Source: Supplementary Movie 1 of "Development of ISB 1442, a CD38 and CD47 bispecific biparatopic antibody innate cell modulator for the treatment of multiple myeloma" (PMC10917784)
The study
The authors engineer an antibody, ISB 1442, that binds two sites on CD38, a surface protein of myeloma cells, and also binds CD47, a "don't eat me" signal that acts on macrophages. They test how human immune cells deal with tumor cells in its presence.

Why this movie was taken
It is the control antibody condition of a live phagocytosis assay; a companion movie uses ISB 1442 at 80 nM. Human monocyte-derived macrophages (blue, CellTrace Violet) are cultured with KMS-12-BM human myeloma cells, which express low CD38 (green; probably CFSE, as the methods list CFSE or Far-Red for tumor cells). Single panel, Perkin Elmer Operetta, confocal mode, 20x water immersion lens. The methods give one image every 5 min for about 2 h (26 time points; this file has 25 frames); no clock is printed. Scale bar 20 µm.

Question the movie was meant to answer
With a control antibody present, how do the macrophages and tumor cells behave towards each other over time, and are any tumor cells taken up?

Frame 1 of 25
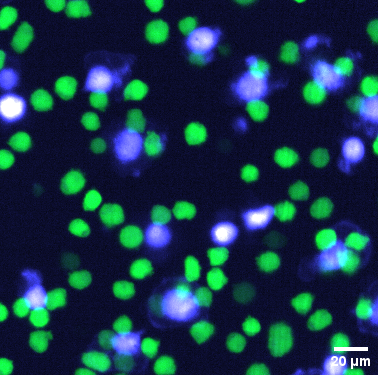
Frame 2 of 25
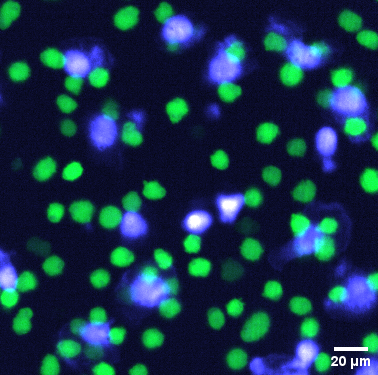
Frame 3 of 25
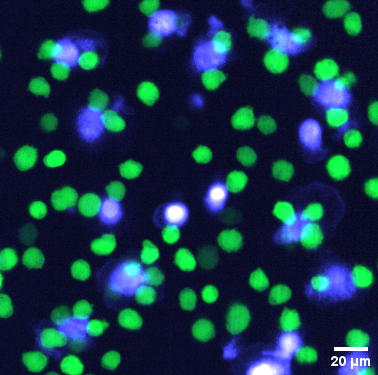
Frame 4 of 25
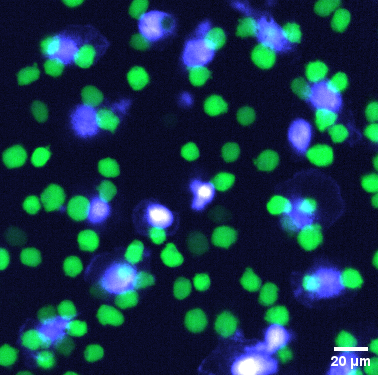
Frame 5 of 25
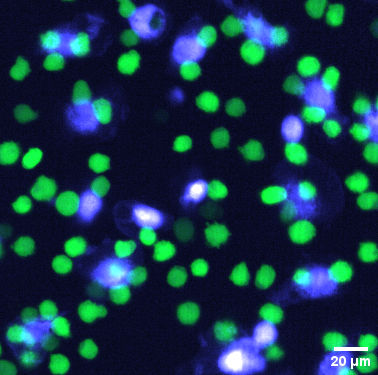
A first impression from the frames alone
Without opsonizing antibody, the two clearest engulfments both take dim tumor bodies while bright whole cells are held and released. Both tumor-labelled bodies that end up in a dye-free gap carry far less label than normal cells. The second had stayed almost still about 15 µm from the macrophage centre, then shifted toward it at frame 22 before any lamella is resolved, vanished, and lay in a ringed gap at frame 25. Dozens of bright contacts show no comparable gap. Inference: the macrophages can close cups, and what they lack for bright cells is a target signal, so baseline uptake here may be clearance of dying cells. Phosphatidylserine or lost CD47 function are candidate signals, neither shown here. Only two events support this.

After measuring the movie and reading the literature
Without antibody help, macrophages eat faint tumor bodies
In one control-antibody movie, all three clear retained engulfments held faintly stained tumor material, possibly dead or dying cells, while brightly stained tumor cells were gripped and not seen to be kept inside.

Human macrophages were filmed with myeloma cells and a control antibody. The first reader saw two engulfments, both of faintly labelled bodies, while bright cells were held and released.

The tests that would settle the cause cannot be run: there is no viability or phosphatidylserine stain, no z-stack and no second control movie. What can be seen is narrower. Three of three clear, retained macrophage gaps in this field hold faint tumor material. At the top, a small faint body outside the macrophage at frame 1 is caught in a ruffle and sits in a gap from frame 5. In the centre, a faint body of near normal size rests 15-17 µm from a compact macrophage at frames 17-21, shifts toward it at frame 22 and lies in a ring at frame 25. Earlier it was farther away and moving, so it was not still throughout. The third, missed at first, is an even fainter body in the left central macrophage at frames 24-25. The faint bodies form a distinct group with equally sharp edges, so they are not just out of focus.

Bright cells were held: about 33 touch macrophages in each frame, and none was seen kept inside. One lay over a small, partial gap that was not kept. Release was rare; 2 of 92 bright track fragments ended free. The measurement can see bright uptake, since bright cells sit in deep gaps with ISB 1442, though that movie has a cleaner background.

Other results go against a simple rule. One faint body touches a macrophage for the whole movie without being enclosed, a fourth is torn up without a gap, and faint bodies in general move as much as bright ones. The contact test runs from p = 0.003 to 0.07 depending on scoring.

Routine clearance of dead or dying cells is the likeliest reading, but 'faint means dead' is inferred, and size or hidden gaps may contribute. Faintness preceded uptake in the first two cases, so digestion did not cause it there.

The paper plots baseline uptake: an isotype group near 20% for these cells in Fig. 4B, and it subtracts baseline in Fig. 2. In the parts read it does not say what is eaten. Phosphatidylserine-dependent clearance of dead cells is well known, as is loss of CD47 protection in apoptosis. This is a small new instance of familiar biology.

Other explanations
1. Size, not death: event 1's body is small (167 px), but event 2's is near normal (about 360 px against about 450-500). 10% as main cause.
2. Visibility bias: bright out-of-focus light or the hazy background of this movie hides gaps round bright cells. Against: bright cells give deep gaps in Movie 2, though that movie has a cleaner background. 15%.
3. Dim because already digested: against for events 1 and 2, dim while outside; open for event 3, which may be a scrap of the fourth body.
4. Empty vacuole or body above the cell: possible for event 3 (T 8); unlikely for 1 and 2. With other causes, 10%.
5. Defocus or bleaching: against; edges are as sharp, and bright cells lose only about 13% (188 to 163).

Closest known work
Nearest opened: PMC6396166: macrophages take apoptotic and necrotic thymocytes through phosphatidylserine, with equal efficiency. Same principle; differs in mouse cells, induced death, viability stains.
PMC9947010 (opened): CD47 guards viable cells and its SIRPα recognition is lost in apoptosis; HeLa and J774.
PMC5617392 (opened): time lapse with a mitochondrial dye shows anti-CD47 makes macrophages eat live lymphoblasts; the converse case, with the viability readout missing here.
PMC4622648 (opened): daratumumab live imaging, no engulfment with irrelevant antibody; mouse macrophages and Daudi cells.
PMC4865731 (abstract only): apoptotic labelled stromal cells were phagocytosed, viable ones were not.
Left as new: only the instance, three dim uptakes in one control field of this assay.

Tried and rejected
Dim bodies less motile as a class: not found; only the event 2 body is slower, 0.82 px per step at frames 17-21 against a minimum of 1.54 for 28 bright tracks. Defocus as cause of dimness: not supported. Bright hits of the gap finder at frames 16-20: inspected, a small unretained partial hole. Release of bright cells: 2 of 92 track fragments end free. Track-level uptake rate: 8 dim fragments include already engulfed and duplicate bodies, so no rate was drawn. Movie 4 as a test of non-target uptake: weak, since compression imprints other colors in blue.

